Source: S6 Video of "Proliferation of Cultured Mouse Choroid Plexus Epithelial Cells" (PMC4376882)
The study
The authors culture choroid plexus from postnatal mouse pups (P4-P10), as cell monolayers or as whole tissue explants, and test how external cues (scratch injury, the growth factors IGF-1 and EGF) affect the cell cycle of the epithelial cells.

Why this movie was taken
It is the explant treated with both IGF-1 and EGF; companion movies show explants with no growth factor or with EGF alone. The intact tissue comes from Fucci cell-cycle reporter mice: mKO2 (red) marks G0/G1 and mAG1 (green) marks S, G2 and M; nuclei with both look orange/yellow and are read as S phase. Fucci is not specific to epithelial cells, and explants may also contain stromal or endothelial cells. Live confocal imaging, single panel, at 15- or 20-min intervals (the paper does not say which for this movie). The printed clock runs from about 53 s to 1 day 10 h 55 min. No scale bar is visible.

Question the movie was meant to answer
Do cells in the intact tissue change cell-cycle state during treatment with IGF-1 and EGF, and if so, when and where?

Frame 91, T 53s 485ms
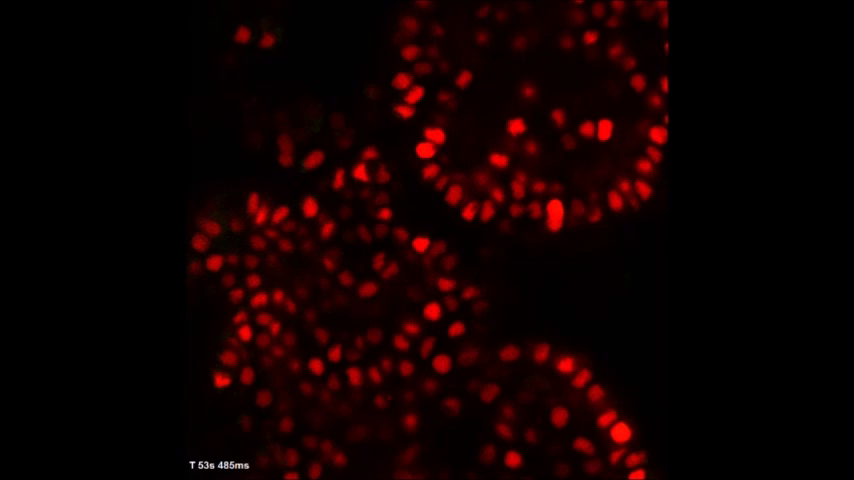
The choroid plexus is a folded, frond-like tissue of the brain ventricles. A single layer of cuboidal epithelial cells covers a stromal core with leaky capillaries, secretes cerebrospinal fluid and forms the blood-CSF barrier. In the intact animal these cells divide rarely after birth. Here, the single-file nuclei curving along the frond margins are probably this epithelium in profile; those inside could be epithelium seen face-on, or stromal or endothelial cells, which Fucci cannot distinguish.

The reporter reads out protein destruction. mKO2 is fused to a Cdt1 fragment that persists through G0/G1 and is degraded once S phase begins; mAG1 is fused to a geminin fragment that builds up from S phase until the APC/C destroys it around mitotic exit. IGF-1 and EGF act through receptor tyrosine kinases, and in many cells the resulting MAPK and PI3K signalling raises cyclin D and pushes cells past the G1 checkpoint. The experiment asks whether that happens within intact tissue.

At the start, the tissue is almost uniformly in G0/G1: essentially every visible nucleus carries mKO2, and none is clearly mAG1-positive. Fucci cannot separate quiescent cells from those in G1. Differences in mKO2 brightness probably reflect both depth and how long each cell has accumulated the reporter.

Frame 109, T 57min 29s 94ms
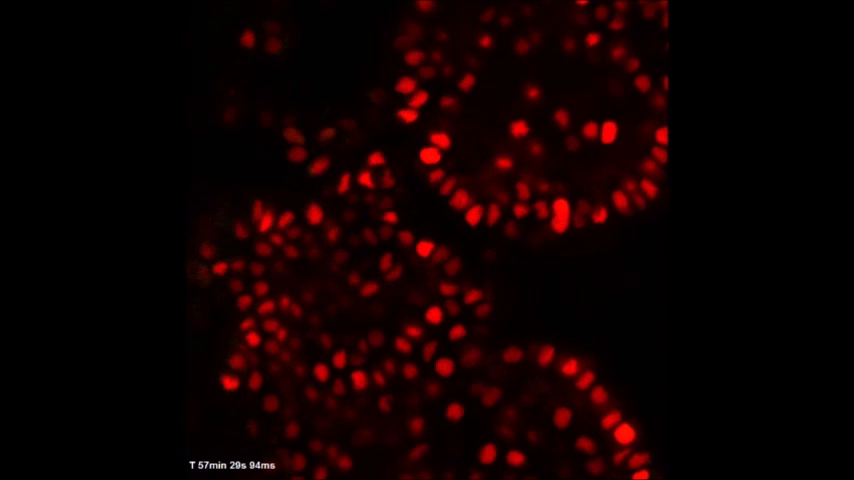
The tissue stays in G0/G1 through the first hour: nearly every nucleus still carries mKO2, and none has become clearly mAG1-positive. This does not mean the growth factors have failed. In other mammalian cells, receptor signalling begins within minutes, but a quiescent cell usually needs many hours to make cyclin D, inactivate Rb and start DNA replication. Fucci sees none of those early steps, so a response could already be under way.

A few nuclei in the loose cell group beside the fronds look slightly more orange, which could be a trace of mAG1. The tint is as weak as the haze already present there, so I would not call S phase yet.

The fronds shift slightly together and keep their epithelial rows intact. Some nuclei inside them brighten or fade, probably because the tissue is settling through the focal plane rather than because cells are making or destroying mKO2.

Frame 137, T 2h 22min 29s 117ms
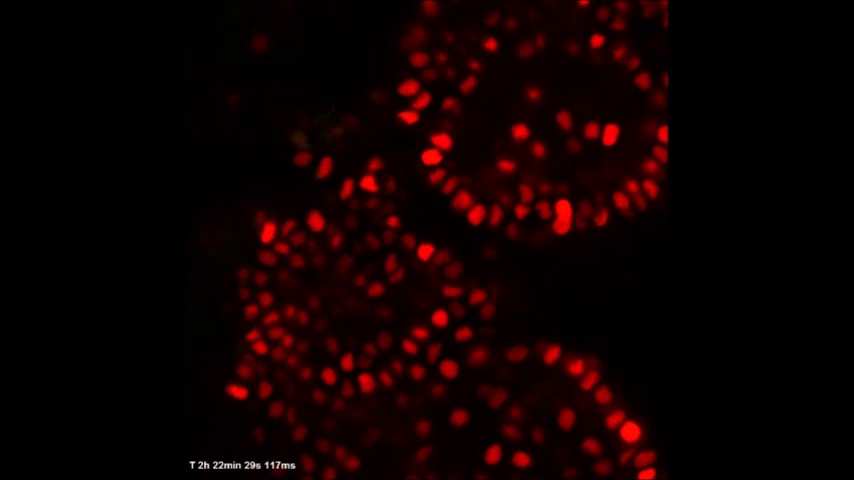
The epithelium remains in G0/G1: its nuclei keep mKO2, and none has become clearly mAG1-positive in nearly two and a half hours. That fits a quiescent tissue still in the lag before DNA replication, though the reporter cannot show whether cells are advancing through G1.

The loose group beside the fronds gives the only ambiguous signal. Two nuclei there turn more orange-olive at about 1.5 to 2 h, then dim as mKO2 fades, while their neighbours stay mKO2-bright. Cells entering S phase should lose mKO2 while mAG1 climbs, but here no strong mAG1 follows. Loss of focus over weak autofluorescence, or cells dying at the damaged edge, is at least as likely as S-phase entry.

The middle frond's outer edge draws slightly inward, and a few edge nuclei disappear, while the large neighbouring frond barely moves. The explant is probably settling or contracting locally, so those losses need not mean mKO2 destruction.

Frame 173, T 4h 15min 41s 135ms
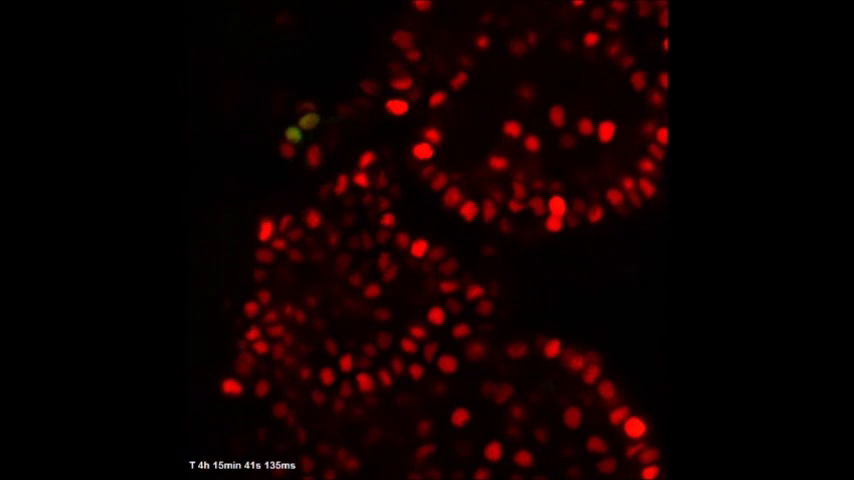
A few cells in the loose group beside the fronds are now the first convincing candidates for S phase. One compact nucleus is mAG1-positive by about 2 h 50 min and remains so through the interval; a second, faint at about 3 h 47 min, is clear by 4 h 15 min. Both look yellow-green to olive, consistent with geminin-reporter build-up while some mKO2 remains. This weakens my earlier suggestion that the signal here was only haze or dying cells, though I cannot tie these nuclei to the earlier pair.

The first appears within one interval where no mKO2-bright nucleus had been, so it probably moved into focus already carrying mAG1. When these cells entered S phase is therefore unknown. They may have been cycling or in late G1 before treatment, and could be stromal.

The epithelial rows keep mKO2 and stay in G0/G1. Nuclei fading along the large frond's nearby margin turn no greener while that margin shifts, so movement through focus is the likelier cause.

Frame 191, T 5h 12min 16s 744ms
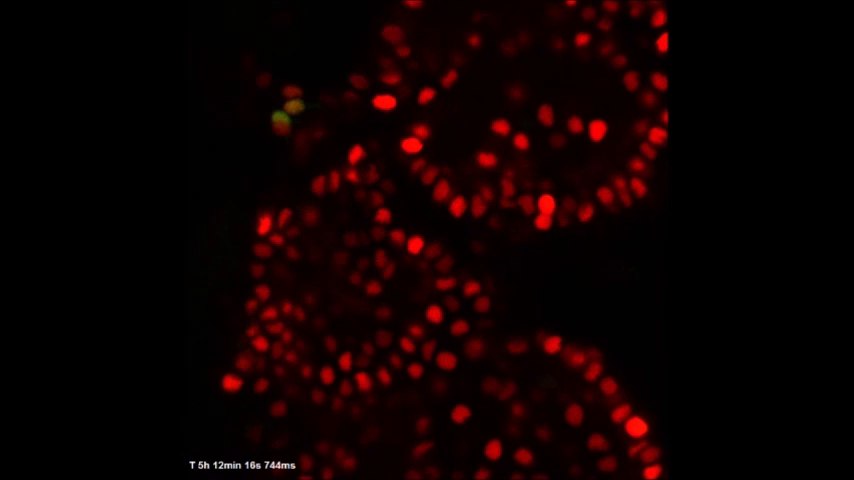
The epithelium is still in G0/G1 after more than five hours of IGF-1 and EGF: its rows keep mKO2, and no nucleus within them turns clearly mAG1-positive. That still fits the lag before DNA replication, so it does not yet count against a response.

The same two candidates in the loose group stay mAG1-positive, and no further cell joins them. Sustained signal supports S-phase reporter content better than a passing haze, but the cells show no clear progression. One dims by about 4 h 44 min, then returns more yellow-orange, whereas advancing through S phase should remove mKO2 and leave mAG1. The other now abuts or overlaps an mKO2-positive neighbour, so its two-toned look is probably two nuclei, not one cell changing state or dividing.

These changes come mainly after 4 h 44 min, as the group and nearby large frond shift together and neighbouring nuclei brighten or fade. Tissue movement through focus is the likeliest cause.

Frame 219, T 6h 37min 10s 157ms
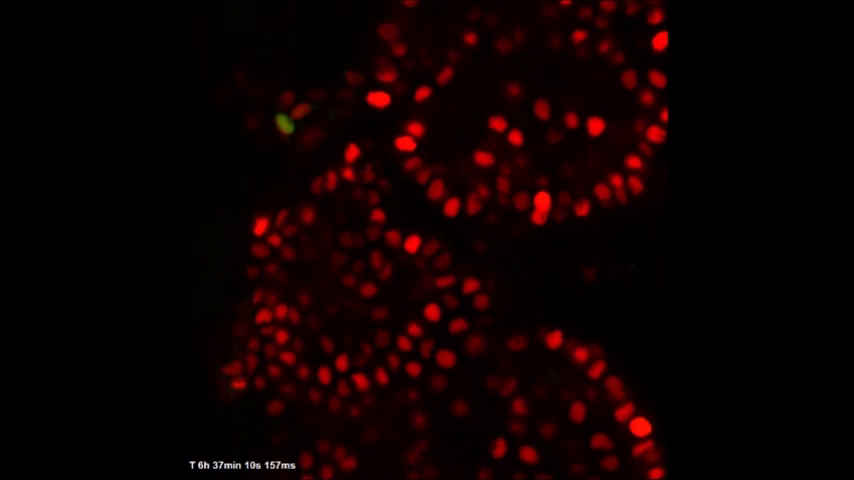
The epithelial rows remain in G0/G1 at about six and a half hours, with mKO2 retained and no clearly mAG1-positive nucleus. Any push by IGF-1 and EGF toward DNA replication is still invisible to the reporter.

In the loose group, the two candidates diverge. One stays mAG1-positive and by 6 h 9 min looks more uniformly green, which fits S phase with mKO2 falling; a thin mKO2 fringe remains, so an overlapping neighbour is still possible. The other turns from olive to orange-red. Going back to G1 would require mitosis, and no division is visible, so a different nucleus probably moved into focus, or the earlier tint was weak. That makes it a poorer S-phase candidate than I suggested.

At the middle frond's outer tip, a bright mKO2 nucleus dims after 5 h 41 min and ends as a small, uneven, slightly orange patch. Movement through focus or cell death at this exposed edge is likelier than S-phase entry, since no clear mAG1 replaces the mKO2.

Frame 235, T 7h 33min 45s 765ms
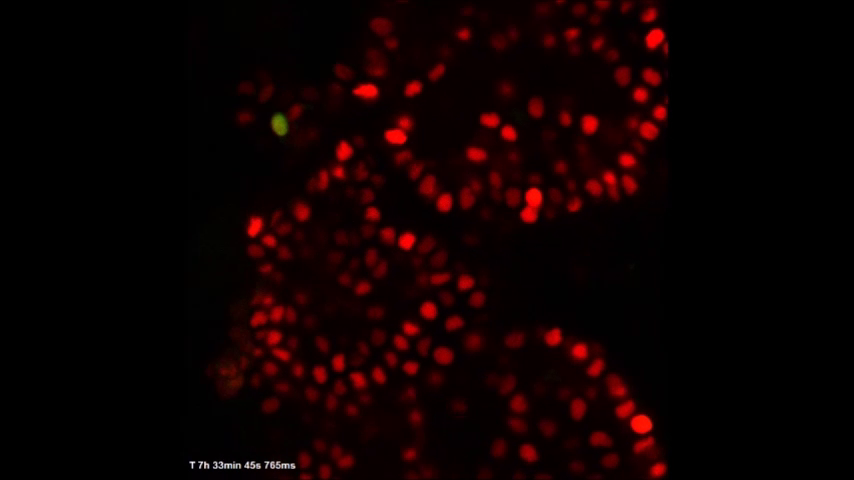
The epithelial rows remain in G0/G1 at about seven and a half hours, still without a clearly mAG1-positive nucleus. At the large frond's lower margin, two mKO2-bright nuclei become easier to tell apart, but this is not a division: neither passes through an mAG1-positive state, so neighbouring nuclei are probably just shifting as the frond moves.

In the loose group, the remaining candidate stays mAG1-positive and now stands clear of most of its mKO2 fringe. That fringe was therefore probably an overlapping neighbour. The nucleus's yellow-green tint still fits S phase with some mKO2 left. The cell beside it is plainly mKO2-positive, which further weakens it as a candidate. Other mKO2 nuclei become visible nearby, probably by moving into focus.

At the middle frond's outer tip, compact nuclei give way to a wider, grainy patch of weak mixed signal. Loss of nuclear outline favours dying cells or autofluorescent debris over S-phase entry, though defocus may contribute.

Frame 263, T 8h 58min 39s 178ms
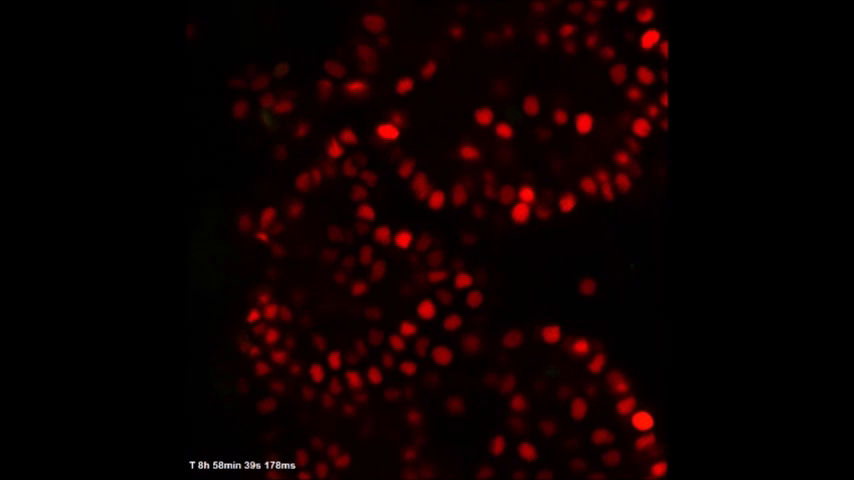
The epithelium is still in G0/G1 at about nine hours: its rows keep mKO2, and no nucleus in them is clearly mAG1-positive.

In the loose group, the remaining S-phase candidate loses its signal, narrowing and dimming from about 8 h 2 min to a faint streak by 8 h 59 min. Mitotic exit could cause this, because APC/C destroys the geminin reporter then. That usually takes minutes, however, and here the loss is stepwise over about an hour, with no mitotic figure or daughter pair visible, although frames 28 min apart could miss a brief division. Several mKO2 nuclei sharpen around it meanwhile, so the cell more likely drifted out of focus than changed state. A weak olive nucleus nearby is too faint to call.

The grainy patch at the middle frond's tip disappears, probably because debris detached or left the plane. A lone mKO2-positive nucleus gradually brightens in the gap between fronds, probably a G0/G1 cell or another fold rising into focus.

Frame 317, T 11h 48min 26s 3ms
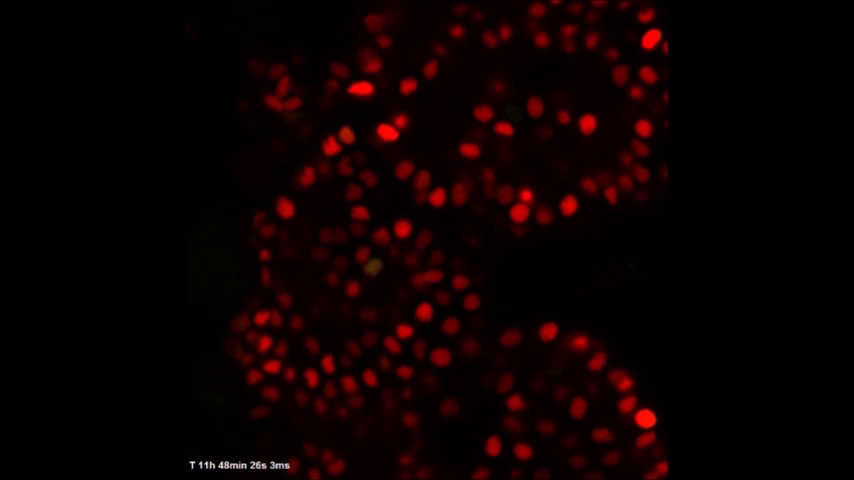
Cells within the frond now appear to enter S phase for the first time. A dim mKO2-positive nucleus inside the middle frond keeps its place among unchanged neighbours, turns olive by about 10 h 52 min and is clearly yellow-green by 11 h 48 min. Geminin reporter is accumulating while some Cdt1 reporter remains, as expected around the G1/S transition. Because I can follow one nucleus through the change, this is stronger evidence than the loose-group candidates. It may be epithelium seen face-on, but could be stromal.

A second nucleus, in the row along the same frond's upper margin, shifts gradually from mKO2-only to orange while its partner stays mKO2-positive. It is probably an epithelial cell beginning the same step.

An onset at 10 to 11 h is plausible for growth factor-driven G1 progression, though this movie alone cannot exclude cells already in late G1. Most nuclei remain in G0/G1. The lone nucleus between fronds vanishes, so it probably drifted through focus.

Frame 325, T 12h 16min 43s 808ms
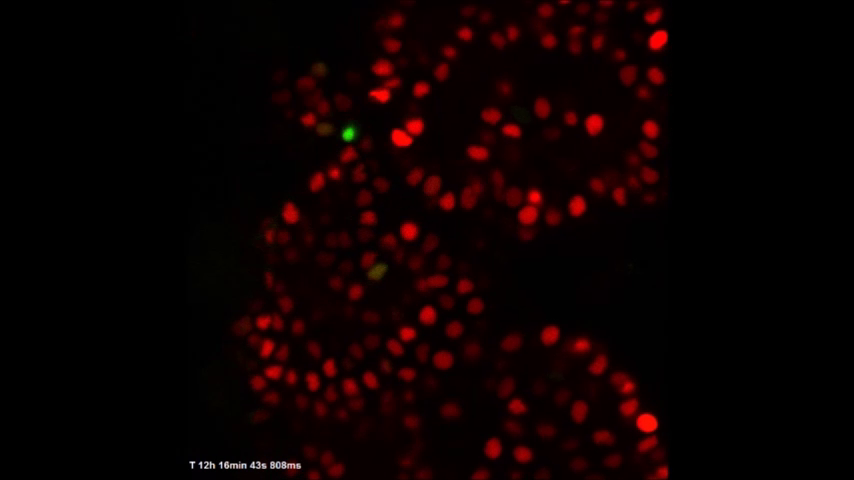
The explant now contains a cell well past S-phase entry. A compact, bright mAG1-positive nucleus with no visible mKO2 lies between the loose group and the middle frond's upper margin, which fits late S, G2 or early mitosis. It sits near the place of the margin nucleus that was turning orange, and that orange nucleus can no longer be identified. Going from mostly mKO2 to bright mAG1 alone usually takes hours, not 28 minutes, and this corner of the tissue has shifted noticeably. More likely a different, already advanced cell came into focus, so I cannot confirm my reading of the orange cell as starting S phase. Its rounded shape and faint halo could mean mitotic rounding, but no division is visible.

The nucleus inside the middle frond keeps gaining mAG1, supporting genuine S-phase entry there. A very dim mAG1-tinted nucleus inside the large frond is not a new responder: it has sat among the same neighbours at about the same weak level since about 9 h, so it may be a resting or arrested cell, or simply autofluorescent. Two weakly double-labelled nuclei also show in the loose group. Most cells remain in G0/G1.

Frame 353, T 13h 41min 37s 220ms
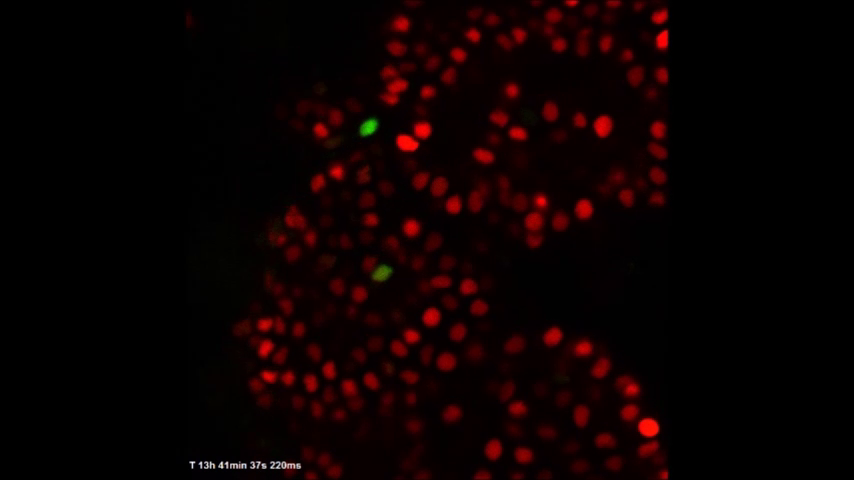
The cell inside the middle frond keeps accumulating geminin reporter. Its nucleus holds its place among mKO2-positive neighbours and shifts from mixed label toward mAG1 between about 12 h 17 min and 13 h 42 min, because mAG1 rises steeply while mKO2 stays about level. Geminin reporter can build up only when APC/C-Cdh1 is off, which is expected from the G1/S transition onward, so this strengthens the case for S-phase entry within the frond. Destruction of the Cdt1 reporter is not yet shown. In the original Fucci design that step belongs to the ligase SCF-Skp2 (PMC10958192), and overlap of the two reporters is the usual early S-phase state.

The advanced cell between the fronds stays mAG1-only for the whole interval, and its nucleus widens into a smooth oval without dividing. That argues against my suggestion of mitotic rounding; late S or G2 is likelier, with some of the widening probably due to better focus.

The dim mAG1-tinted nucleus in the large frond persists without clearly brightening. The two weakly double-labelled nuclei in the loose group fade as that group shifts, probably through focus. Nearly all other cells remain in G0/G1, so the visible response is still sparse and unsynchronised.

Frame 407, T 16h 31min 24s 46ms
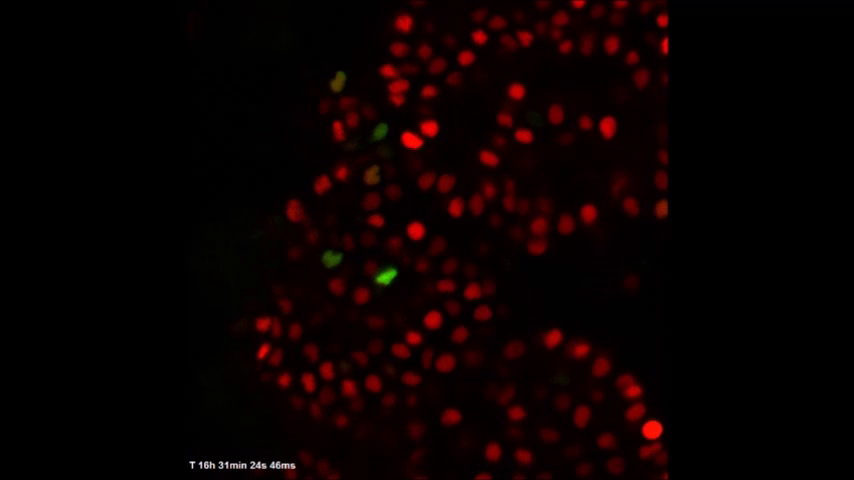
S-phase entry is spreading to more cells within the fronds. The first responder in the middle frond becomes strongly mAG1-positive: geminin reporter outshines mKO2 by about two to one at 15 h, roughly four to five hours after its first tint, and is still climbing. Its mKO2 hardly falls, so S phase is better supported than G2. Nearby, a dim nucleus repeats the sequence in place: it gains mAG1 by 14 h 38 min and is mAG1-dominated by 16 h 31 min. A notched nucleus near the frond's upper margin slowly gains mAG1 over its mKO2.

In the large frond, a nucleus in the marginal row at the field edge also gains mAG1. Its place in that row makes it probably epithelial, though it could be two overlapping nuclei. These staggered starts suggest each cell crosses the G1 checkpoint on its own schedule; most remain in G0/G1.

The advanced cell between the fronds rounds at about 15 h and then dims. A fainter mAG1-tinted nucleus lies beside it at the end, but no mitotic figure is visible, so defocus is as likely as division. A double-labelled loose-group nucleus appears abruptly, probably by moving into focus.

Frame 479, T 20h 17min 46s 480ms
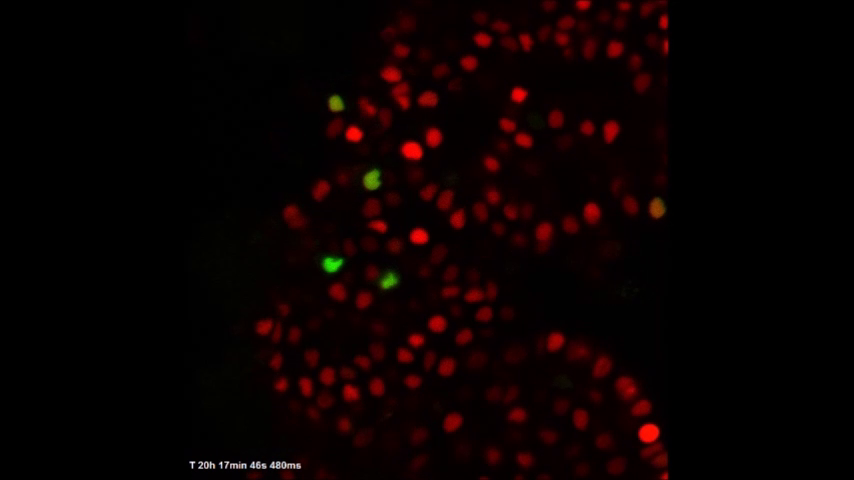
S-phase entry continues one cell at a time. The notched nucleus near the middle frond's upper margin shifts in place from mKO2-dominated to mAG1-dominated by 20 h 18 min. The change comes from geminin reporter roughly tripling while mKO2 stays level, so it shows APC/C-Cdh1 switched off rather than Cdt1 reporter being destroyed. The second responder, whose mKO2 was always weak, brightens to almost pure mAG1, fitting later S phase or G2. In the large frond, the marginal nucleus at the field edge now shows as one oval whose mAG1 has more than doubled, which weakens the overlap explanation and favours S-phase entry by an epithelial cell. The middle-frond responders have notched or irregular nuclei, unlike their rounder neighbours, so some may be stromal.

The first responder begins to lose mAG1 after about 19 h, down by about a quarter at 20 h, while its mKO2 holds. Defocus should dim both reporters, so its geminin reporter is probably falling, although no daughter pair appears. The advanced cell between the fronds fades by 17 h 28 min, also without recognisable daughters; defocus or an unseen mitotic exit remains possible there. The loose-group nucleus fades and returns, probably through focus. Most cells remain in G0/G1.

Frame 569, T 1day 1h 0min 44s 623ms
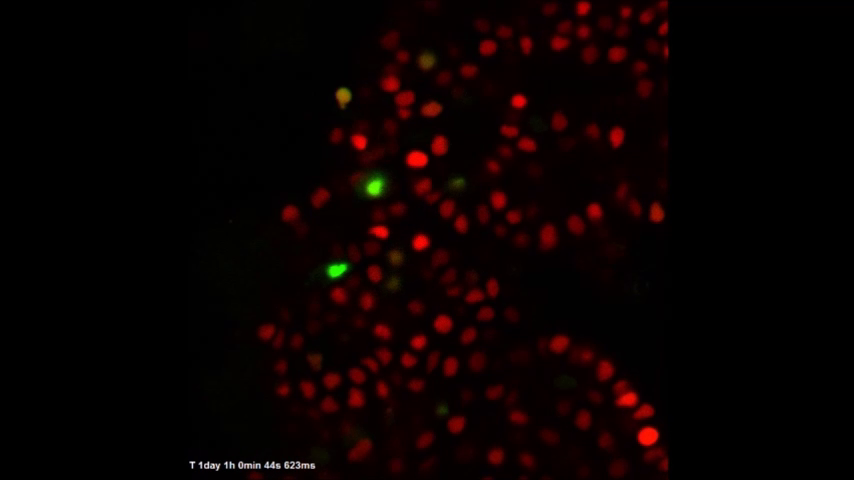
The responders now part ways: some keep gaining geminin reporter while others lose it without dividing. The notched responder reaches its mAG1 peak by about 22 h 40 min, some six hours after it became visibly double-labelled, which fits S phase or G2. Its mKO2 has not fallen. It loses its notch and acquires a diffuse halo, but the halo lasts over two hours, too long for an ordinary mitosis, and no division is visible. The second responder also stays strongly mAG1-positive.

The field-edge marginal nucleus does the opposite. Its mAG1 drops to about a third between 21 h 40 min and 25 h while its mKO2 and outline hold steady. Focus cannot remove one reporter from a nucleus and spare the other, so the cell probably regained APC/C-Cdh1 activity and backed out of its advance, though a second nucleus leaving from beneath it is not excluded. The first responder likewise falls to a weak mixed signal, with mAG1 lost far faster than mKO2 and no daughters seen.

Several dim nuclei gain mAG1, most clearly one in the upper tissue and one beside the first responder, so new starts continue. The loose-group nucleus turns more mKO2-weighted and develops a small protrusion, perhaps reflecting damage. Most cells remain in G0/G1.

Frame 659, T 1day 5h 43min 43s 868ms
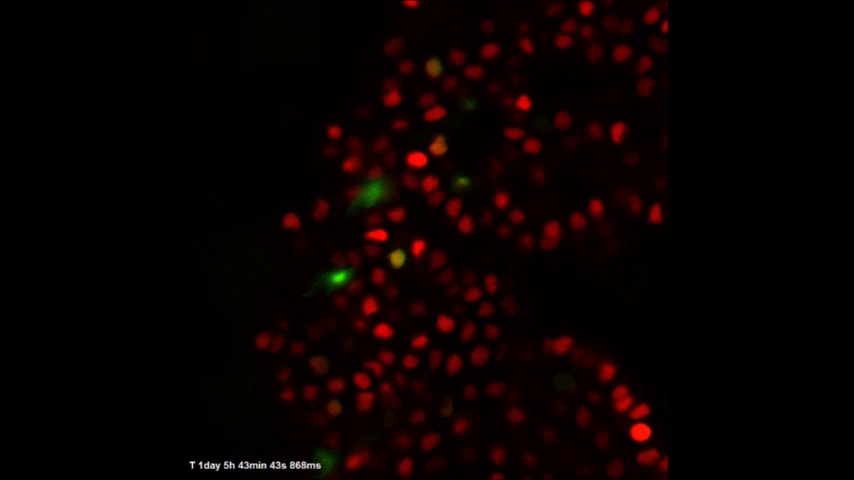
Geminin reporter leaves the nucleus in two strongly mAG1-positive cells near the middle frond's upper side. In the notched responder it spreads over hours into a broad, blurred cell shape, while the total mAG1 in the area stays about constant, so the protein is redistributing rather than being destroyed. The second cell keeps a bright nuclear core but fills a tapering process. A third patch of cell-wide mAG1, irregular and without a distinct nucleus, has emerged at the lower edge of the field. Nuclear-envelope breakdown in mitosis would release mAG1, but much faster, and no daughters appear. Slow leakage from a damaged or stalled cell is likelier. The tapering shape suggests a stromal or other non-epithelial cell.

Other cells keep changing state. A dim nucleus nearby brightens in place to near-equal mAG1 and mKO2 by about 27 h 20 min, although mKO2 brightens too, so rising into focus contributes. An mKO2 nucleus farther into the upper tissue gains mAG1 beside a neighbour that does not. A different upper-tissue nucleus peaks in mAG1 at about 27 to 28 h, then loses part of it while mKO2 holds, and the one I earlier saw turn orange loses its faint mAG1 the same way.

The loose-group nucleus with a protrusion vanishes within half an hour. A double-labelled nucleus shows there twice in the next two hours and then only mKO2; it may be a different cell. Most cells remain in G0/G1.

